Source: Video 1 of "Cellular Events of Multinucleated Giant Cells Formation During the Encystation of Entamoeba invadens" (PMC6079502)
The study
The authors put trophozoites (the motile, feeding stage) of the reptilian parasite E. invadens, strain IP-1, into a low-nutrient, glucose-free medium (LG 47) at 25°C to induce cyst formation, and use microscopy to study the cells in these cultures, particularly the very large cells they call multinucleated giant cells (MGC).

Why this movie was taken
It is part of the basic description of the culture. The caption says it shows trophozoites, cysts (the dormant, chitin-walled stage) and MGC taken from an encystation culture. Single panel, greyscale transmitted-light view of live cells; no fluorescent marker is visible. The methods say that cultures for live imaging were generally dispersed with galactose and diluted. Scale bar 50 µm. Culture age, frame interval, total duration and whether the cells are under a coverslip are not stated for this movie.

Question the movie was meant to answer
What kinds of cells are present in the encystation culture, and how do they compare in size, appearance and movement?

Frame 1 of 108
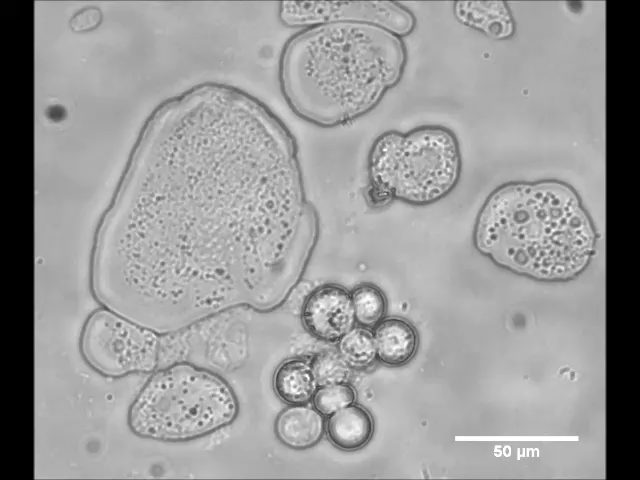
Starved *Entamoeba invadens* is dividing its population between dormant and active states, and this field holds the outcomes side by side. In other work, glucose-poor, low-osmolarity medium makes trophozoites aggregate in a way that free galactose blocks, and they then round up and lay down a chitin wall (PMC7379229). About nine round cells, each roughly 15 to 22 µm across, still adhere in a cluster, and their sharp, refractile outlines fit cysts; the paler ones may be precysts, empty walls or simply out of focus.

Around them, unwalled amoebae about 30 to 50 µm across keep irregular outlines and granular or vacuole-rich cytoplasm, as expected of trophozoites. One is constricted into two lobes with debris stuck at its edge, perhaps at a uroid, the trailing end where amoebae gather surface material. The giant cell, about 90 by 100 µm, is presumably an MGC, although its nuclei cannot be resolved here. Its granular endoplasm is surrounded by clear ectoplasm, the actin-rich layer from which amoebae push pseudopods, and this widens into a lobe on the side near the cysts. The neighbouring cell above has a similar clear margin, so this organisation is not unique to the giant.

The movie can now test whether the giant is motile like a trophozoite or inert like a cyst. One frame cannot show movement, nor how this giant arose; other work attributes such cells to fusion of trophozoites inside aggregates (PMC7379229).

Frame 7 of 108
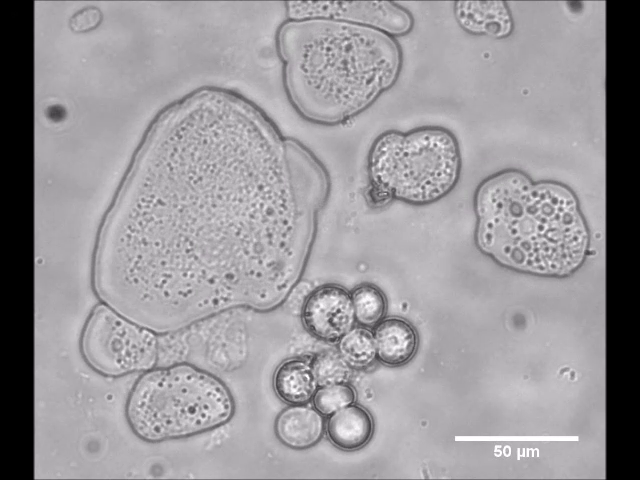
The giant cell is alive and motile: it pushes out ectoplasm as its trophozoite neighbours do, so it is not dormant. Its clear lobe first travels along the flank away from the cysts, its upper end advancing about 25 µm, and then abruptly swells outward there by roughly 10 µm beside the bilobed cell. Meanwhile a few granules enter the lower part of the region the lobe first occupied.

A faint line still separates the new clear lobe from the granules. This fits a bleb, in which actomyosin-driven pressure lifts membrane off the cortex and fluid enters ahead of organelles; blebbing is known in *E. histolytica* (PMC10217974). Actin-driven protrusion remains possible, since actin is not labelled. The giant's shoulder above the lobe draws in about 3 µm and its far flank up to 2 µm, and its outlined area does not change, so cytoplasm is being moved from one part of the cell to another rather than the whole cell migrating.

The vacuolated trophozoite also extends a lobe, while its opposite, debris-bearing edge retracts a few micrometres, suggesting a uroid. The cell above the giant bulges at one shoulder. The cysts and the bilobed cell hardly change.

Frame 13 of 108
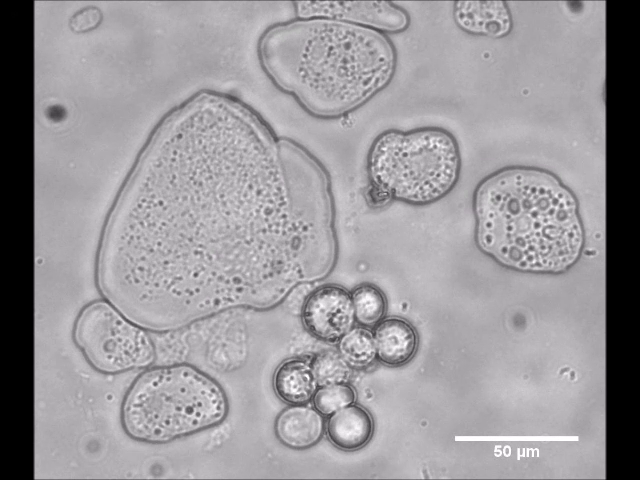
The giant cell extends its protrusion sideways and then starts to fill it. The clear lobe spreads down the flank toward the cysts, pushing the edge there out by about 11 µm. Granules streak near its lower end, then a cluster of granules and a ring-like vacuole enters the clear zone and slows. The sharp line still holds back granules higher up, so the barrier seems to have opened locally. That fits a residual actin cortex left by a bleb and then breached, although a gel-like ectoplasm softening in one spot is also possible. The opposite flank draws in 2–3 µm along much of its length, enough to offset most of the lobe's gain in area, so the cell's centre has shifted by only about 3 µm.

The cell above uses the same layout, advancing a granule-free front by about 8 µm while its rear withdraws from debris. The amoeba touching the giant lifts a clear cap about 4 µm high with a line retained beneath it. The vacuolated trophozoite smooths out its lobe and also pulls away from its debris, which stays put; this weakens my uroid reading for that cell. The cysts and bilobed cell remain still.

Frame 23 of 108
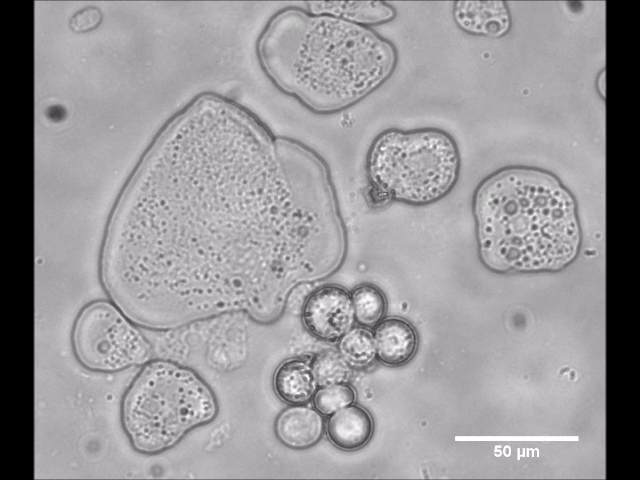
The giant cell now opens a second protrusion while its first slows. The original lobe's edge gains only about 4 µm, and more granules, with the ring-like vacuole, press into its middle; the line still holds back those higher up, so the barrier remains breached only locally. Then, late in the interval, a rounded bulge pops out about 6 µm on the margin facing the cysts. Its sudden onset fits pressure released through a weak patch of cortex. Granules follow to its neck almost at once, so any cortical barrier there is probably thin or absent. The opposite flank has drawn in another 2 µm, hinting at slow whole-cell displacement.

Smaller amoebae reshape too. The one above enlarges its clear front as its rear recedes further from the debris. The one touching the giant smooths its clear cap and packs granules behind it. The lowest swings a lobe outward as its flank toward the cysts retracts. The cysts stay inert, and the bilobed cell scarcely changes, with no progress toward division.

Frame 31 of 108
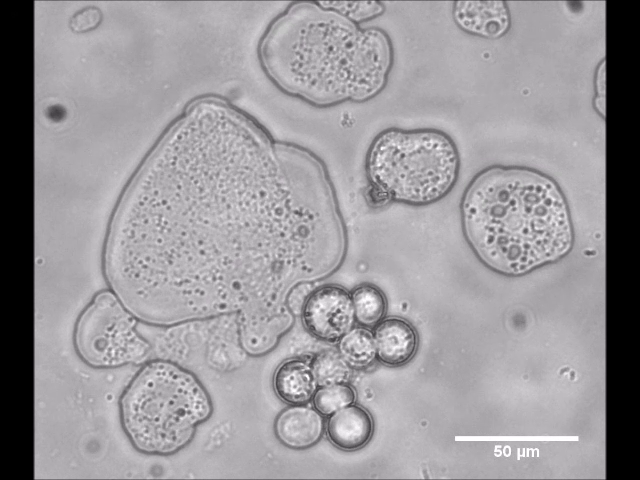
The giant cell shifts its outgrowth to the second site: the bulge facing the cysts lengthens by about 13 µm into a blunt, slightly bent pseudopod, while the first lobe's edge stalls. It grows throughout, fastest in the second half, and granules stream nearly to its tip, so the initial bleb-like bulge has become a sustained, cytoplasm-filled protrusion. Probably the lobes share one internal pressure, so flow goes where the cortex yields most easily. The first lobe still keeps its line against granules. A small clear cap also lifts at the giant's apex, while the far flank draws in 1–3 µm, most near its lower end, so the giant still has several fronts and little net travel.

The vacuolated trophozoite moves as a unit, advancing 4–5 µm toward the bilobed cell with its vacuoles following and its rear drawing in. The cell above the giant develops opposed notches around a granule-filled rear lobe; local contraction could do this, and it isn't evidence of division. The cysts and bilobed cell stay still.

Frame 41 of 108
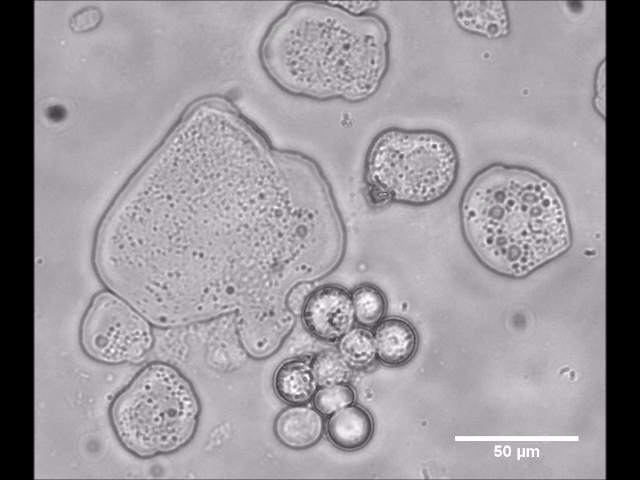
The giant cell redirects its endoplasm again, this time away from the cysts. A dark granule near the pseudopod's base slides roughly 25 µm along the lower margin toward the far flank, slowly at first, and neighbouring granules streak in the second half. That flank then swells outward by about 4 µm, while the margin above it flattens inward, the first lobe's upper end draws back about 3 µm and the pseudopod gains only about 1 µm. This supports shared internal pressure, with contraction in one region probably driving fluid toward yielding cortex elsewhere. It also weakens my earlier hint of whole-cell displacement, since the far flank has reversed.

The amoeba touching the giant withdraws its pointed end and rounds up as their contact lengthens. The lowest amoeba shifts 4–5 µm away from the cysts as a unit, its notch smoothing out. The cell above the giant loses most of its constriction, so that was a transient contraction rather than division. The cysts and bilobed cell remain essentially still.

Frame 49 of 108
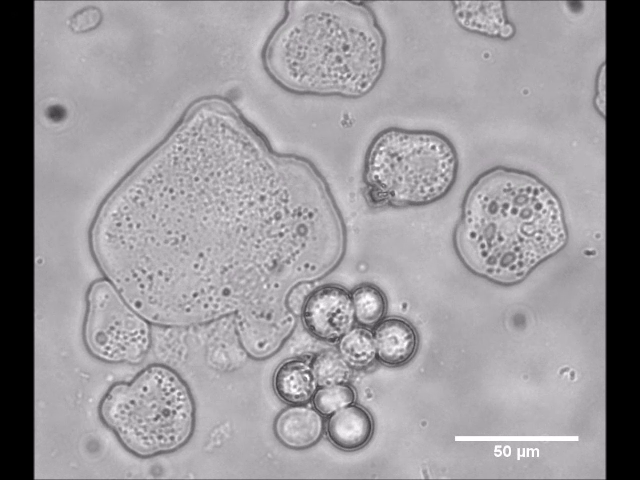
The vacuolated trophozoite gives the clearest evidence so far that these amoebae bleb. Early in the interval a clear bulge pops out at its lower end within a single frame, bounded inside by a faint line where the old edge lay. The bulge then broadens along the flank toward the cysts, and vacuoles move into the space, some elongating as they shift. Membrane probably lifts off its cortex under pressure, then the detachment spreads sideways as the old cortex breaks down; actin is unlabelled, so this is inference. The cell's edge ends 5–6 µm further out, while the opposite margin draws in 2–3 µm.

The lowest amoeba pushes a rounded lobe about 4 µm away from the cysts, and the one touching the giant extends a clear lobe along their contact, leaving its granules behind. The cell above advances a clear front away from the giant. In the giant, endoplasm keeps flowing toward the far flank: the dark granule travels about 11 µm further along the lower margin, slowing late, and that flank swells by about 3 µm, while the first lobe and pseudopod hold still. Large size hasn't abolished motility, but here smaller cells reshape more of their outline. The cysts stay inert.

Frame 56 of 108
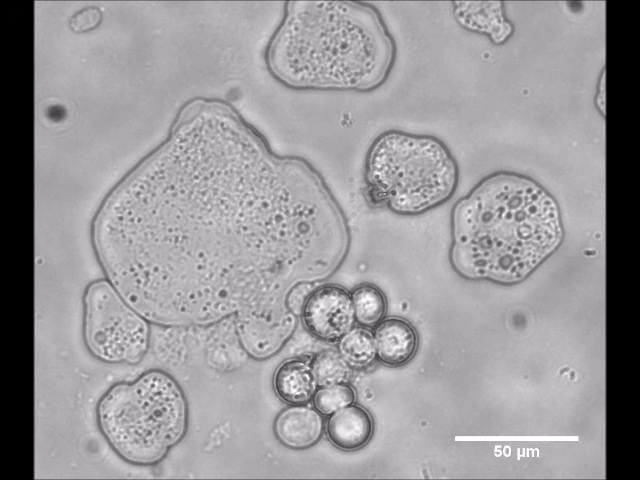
The debris-bearing cell, the one earlier called bilobed, leaves its long quiet spell and blebs twice. First a small bulge pops out right beside the debris and quickly widens; granules enter it and the edge there ends about 4 µm further out. Later a clear blister lifts on the side facing the vacuolated trophozoite, with the old edge visible inside it as a faint line. The sudden onset and retained line fit membrane detaching from the actin cortex, which is probably then dismantled so granules can pass. A bleb beside the debris argues against a simple trailing uroid there, and the two blebs point in different directions, so the cell reshapes more than it travels.

The giant does the same late on: its apical clear cap bulges about 2 µm sideways while its granules stay behind. The vacuolated trophozoite pops out a bleb about 4 µm high on the flank facing the debris-bearing cell, then lifts another at its lower corner in the last frame, with a line retained inside. The amoeba above the giant bulges at one shoulder, then spreads a clear front about 4 µm further out as its opposite edge withdraws, and the lowest amoeba also shifts about 4 µm away from the cysts. Blebbing thus looks shared across sizes; the cysts remain inert.

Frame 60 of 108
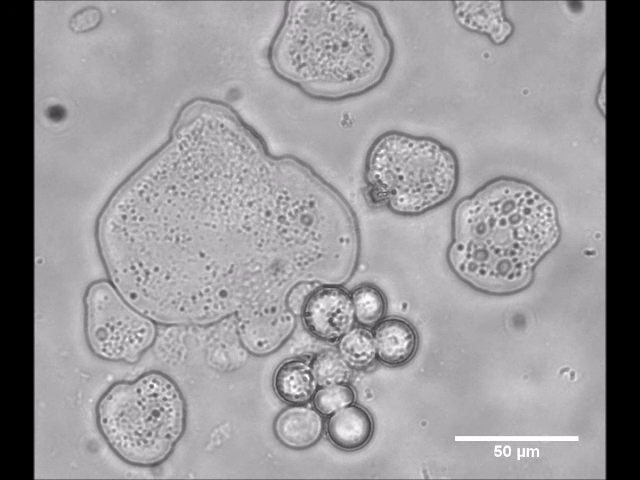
The giant cell revives its stalled first lobe. A small step appears on the lobe's margin facing the debris-bearing cell, then the whole edge keeps advancing, ending about 4 µm further out at its front and 6–7 µm at its corner, where it spreads over the side of the cyst cluster. A pair of granules near that corner slides along the inside of the new edge, and the ring-like vacuole drifts about 4 µm, mostly parallel to the front, so endoplasm is turning within the lobe as well as pushing forward. The far flank draws in about 2 µm and the pseudopod tip about 1 µm. That fits pressure again driving fluid toward yielding cortex. If the far flank keeps following, it would become real displacement.

Two smaller amoebae bleb as well. In the cell above, a clear bulge starts at one lower corner and spreads sideways along the margin facing the giant, about 4 µm deep with the old edge still faintly visible. The vacuolated trophozoite does likewise on its cyst-side end, reaching about 5 µm, but its vacuoles follow and its opposite edge retracts about 2 µm, so here blebbing appears to carry the cell forward. The debris-bearing cell's blister stops growing and its inner line fades, probably as the old cortex disassembles. The cysts stay inert.

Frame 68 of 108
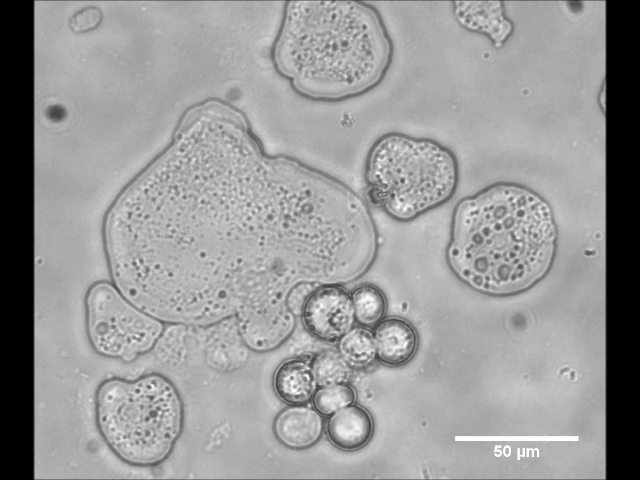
The giant cell now begins to translocate rather than just change shape. Its revived lobe advances steadily by about 7 µm toward the debris-bearing cell, while the far flank keeps following by about 3 µm and the pseudopod tip draws back 1–2 µm. Granules stream into the lobe's middle, leaving a clear rim at the front. One front is thus winning: contraction elsewhere probably drives endoplasm into it. This revives the displacement I had doubted, although the trailing edge still lags. The apex remains a competitor: a small fresh bulge lifts on its clear cap and spreads 2–3 µm down the shoulder toward the debris-bearing cell, with an inner line still holding back granules.

The vacuolated trophozoite fills in the notch on its lower flank early on, while its upper margin and far corner retract about 2 µm, so it becomes rounder; its vacuoles, which amoebae lose when they encyst (PMC3794519), and lack of a refractile wall give no sign of encystment. Late on, the debris-bearing cell pushes a small lobe about 2–3 µm outward beside its debris. The lowest amoeba deepens its notch, and the cysts stay inert.

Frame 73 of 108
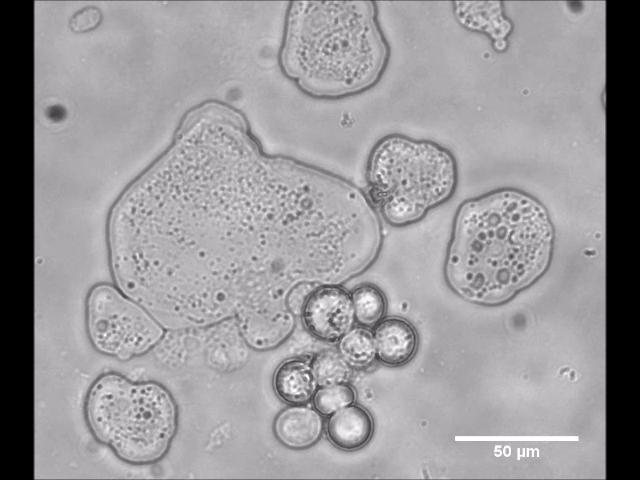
The giant cell's travel becomes better balanced: its leading lobe and far flank each shift about 2 µm the same way, so the rear now keeps pace with the front. Granules fill the lobe while its thin clear rim persists, and the edge now abuts the debris on the neighbouring cell. Part of its lower margin swells about 3 µm, so the endoplasm still has more than one outlet.

The vacuolated trophozoite blebs again midway: a small bulge appears at its lower end, an elongated vacuole enters almost at once, and the bulge broadens until that end lies 4–6 µm further out. Its opposite side draws in 2–3 µm, so the cell elongates, reversing its earlier rounding. The lowest amoeba swings a lobe about 5 µm away from the cysts as its near flank retracts about 3 µm.

The small amoeba at the field's edge puts out a round, clear bead, about 4 µm wide, from the tip of its tapered end; its narrow neck and steady growth fit a small bleb. The cysts remain inert.

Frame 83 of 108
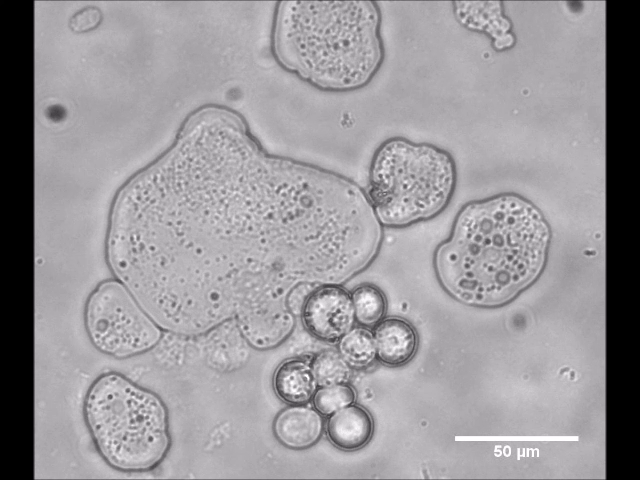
The giant cell's translocation stalls and its endoplasm turns back. The leading lobe stops advancing at the debris-bearing neighbour, while a dark granule glides steadily about 9 µm along the far flank, which bulges slightly. The lower margin swells about 3 µm and the apex sinks about 2 µm, so the balanced travel I described was short-lived. Physical contact could resist the lobe, but a shift in cortical contraction would explain it equally well.

The vacuolated trophozoite abruptly blebs early on its cyst-facing flank, adding about 5 µm and leaving a notch above, then mostly holds that shape as its upper margin draws in 2–3 µm. Granules gradually fill the debris-bearing cell's clear lobe and its notch smooths, so the two lobes were transient protrusion rather than division; that lobe also swells past the debris into direct contact with the giant, and the two outlines stay separate. The cell above retreats 3–5 µm from the giant, and the lowest amoeba withdraws its cyst-side flank and elongates.

The edge cell adds a second clear bead beside the first at its tapered end, within a few frames, so it is putting out successive small blebs there. The cysts remain inert.

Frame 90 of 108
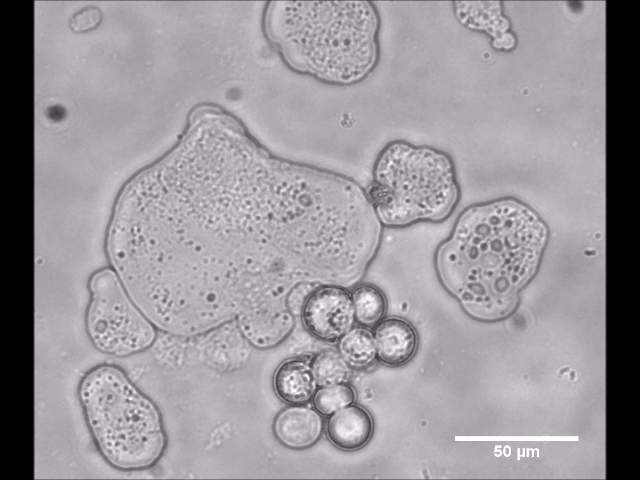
The vacuolated trophozoite blebs again, just past the middle of the interval: a clear bulge pops out at its lower end, then broadens until that end lies about 6 µm further out. Small granules enter late while the large vacuoles reach only its neck, and the opposite margin draws in about 2 µm. Pressure probably detaches membrane first, with a narrow neck or residual cortex then holding back large organelles.

The amoeba touching the giant pushes a similar clear knob about 5 µm along their contact as its other end withdraws, and the debris-bearing cell raises a smaller bleb opposite its debris. The lowest amoeba and the cell above each advance a clear front 4–5 µm.

The giant's leading lobe stays stalled at its front but starts to yield at its corner near the cysts, swelling 4–5 µm there. Its apical shoulder contracts and, late on, a small clear cap lifts there, while a dark granule drifts about 4 µm along the far flank toward the apex. Its activity thus remains local, whereas smaller cells reshape more of themselves. The cysts stay inert.

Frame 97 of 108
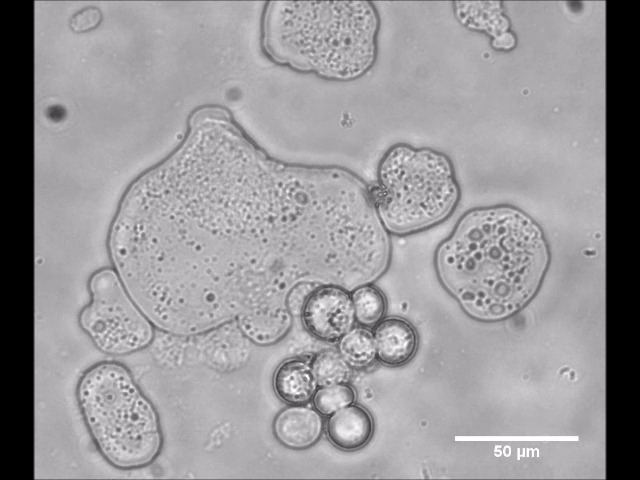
The giant cell restarts its stalled leading lobe. The edge advances about 4 µm beneath the debris-bearing cell and about 7 µm at the corner beside the cysts, where granules and fine streaks align along the flow early on, while the far flank draws in about 2 µm and the pseudopod tip about 1 µm. The lobe thus restarted while still in contact with its neighbour, so contact alone probably wasn't what stopped it. Pressure still has a rival outlet: the clear apical cap persists as its sides narrow into a knob, granules held back beneath.

The vacuolated trophozoite absorbs its latest bleb by extending it. In the first frames a clear sheet spreads from the bleb up the flank away from the cysts, adding 5–6 µm and filling the notch, with the old edge visible inside; it then creeps further up as the upper margin retracts about 3 µm and large vacuoles move into the lower end. The earlier barrier was thus temporary, as expected if residual cortex breaks down or the neck widens. The cell is rounder but unwalled, so this isn't encystment.

The debris-bearing cell fills a lower lobe by about 4 µm, leaving its debris in a deeper indentation; the debris does not move, so it is perhaps a local adhesion. Late on, the amoeba touching the giant bulges 2–3 µm on its free side. The cysts remain inert.

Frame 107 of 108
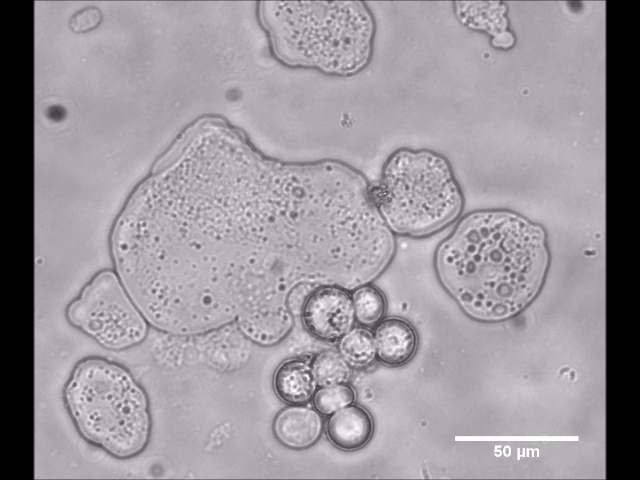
The giant cell's apical outlet now opens sideways as a spreading bleb. Early in the interval its clear cap extends down the shoulder away from the debris-bearing cell, over 20–25 µm of margin and about 5 µm deep, then slows as the knob sinks about 4 µm. The old edge persists inside as a line holding back granules, so membrane probably peels progressively from a residual cortex. The leading lobe gains only about 2 µm at its front and 3 µm on its upper margin.

The amoeba touching the giant first fills the notch on its free side with clear cytoplasm, then late on pops out a small bleb there, ending about 6 µm further out. The lowest amoeba bulges on its free flank, then its granules and opposite edge follow by about 5–6 µm, so protrusion becomes displacement. The debris-bearing cell pushes about 3 µm toward the vacuolated trophozoite until the two touch, without visible fusion.

The culture thus holds inert, cyst-like cells beside motile amoebae of very different sizes. Since the first frame the giant's centre has moved about 17 µm, within the range of the smaller cells, but that is only about a fifth of its own width. Its nuclei and origin remain unresolved.

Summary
Starved *E. invadens* here holds two physiological states: inert, refractile, cyst-like cells and unwalled amoebae that keep remodelling. Only frame numbers are available, because the real timing is not stated. The amoebae often push out clear, granule-free lobes, and granular endoplasm later fills many of them. Lines retained along the old edge suggest blebbing, in which pressure lifts membrane from the actin cortex, although actin is unlabelled. Some blebs gain more than 3 µm within one frame and then spread along the margin.

The giant built a lateral lobe (frames 1–13), then a bulge toward the cysts that became a pseudopod (23–31). It turned its endoplasm toward the far flank (31–49), then advanced its first lobe (56–73), stalled at its front (73–90) and resumed (97), most strongly at the corner beside the cysts. A bleb spread from its apex by frame 107. Its leading edge ended about 32 µm forward but its rear only about 8 µm, while its apex sank about 13 µm, so it lengthened along its travel as well as moved. Its outlined area rose by only about 4%, so most of this was redistribution of one cell's contents. The lowest amoeba travelled about 30 µm, more than half its length. Constrictions smoothed out without division. The debris on one amoeba stayed fixed while that cell shifted, which argues against a uroid there.

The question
The movie answers this partly. Frame 1 shows the size classes: cyst-like cells about 15–22 µm across, trophozoite-like amoebae about 30–50 µm, and one giant about 90 by 100 µm. Frames 1, 56 and 107 show the cysts unchanged in place, while both amoeboid classes change shape. The giant has the same granular endoplasm, clear ectoplasm and blebs as smaller cells. Its centre moved about 17 µm, against about 12–30 µm for the smaller amoebae, so it was not slower in absolute terms, but that is about a fifth of its own width against a third to four-fifths of theirs. The movement contrast between cysts and amoebae is therefore clear. The giant's multinucleate state is not shown, because nuclei are unresolved, and chitin is unstained. With only one giant and no stated frame interval, speeds and a general size effect cannot be established.

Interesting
First, the giant ran several fronts at once, and growth at one often coincided with stalling or retraction at another (frames 31–41 and 60–68). Its lobes may share pressure without stable polarity. I am moderately confident of the pattern but not of the cause. Tracking granules and outlines in many cells of different sizes, with myosin inhibition, would test it.

Second, the retained inner lines suggest a residual cortex that lets fluid pass before organelles (frames 7–31, 49 and 107). Blebbing is known in *E. histolytica* (PMC10217974). I am fairly confident these are blebs, less so that the line is actin. Live imaging of actin and membrane would decide, if suitable reporters work in this species.

Third, the giant stayed pressed against one amoeba in every frame shown, and later against the debris-bearing cell, without visible fusion. Other work attributes these giants to fusion of trophozoites within aggregates (PMC7379229). Contact alone may not suffice for fusion, or these cells may not be competent. The observation is firm but does not exclude fusion as the giant's origin. Mixing two differently labelled populations and scoring double-labelled giants over long imaging would test that.

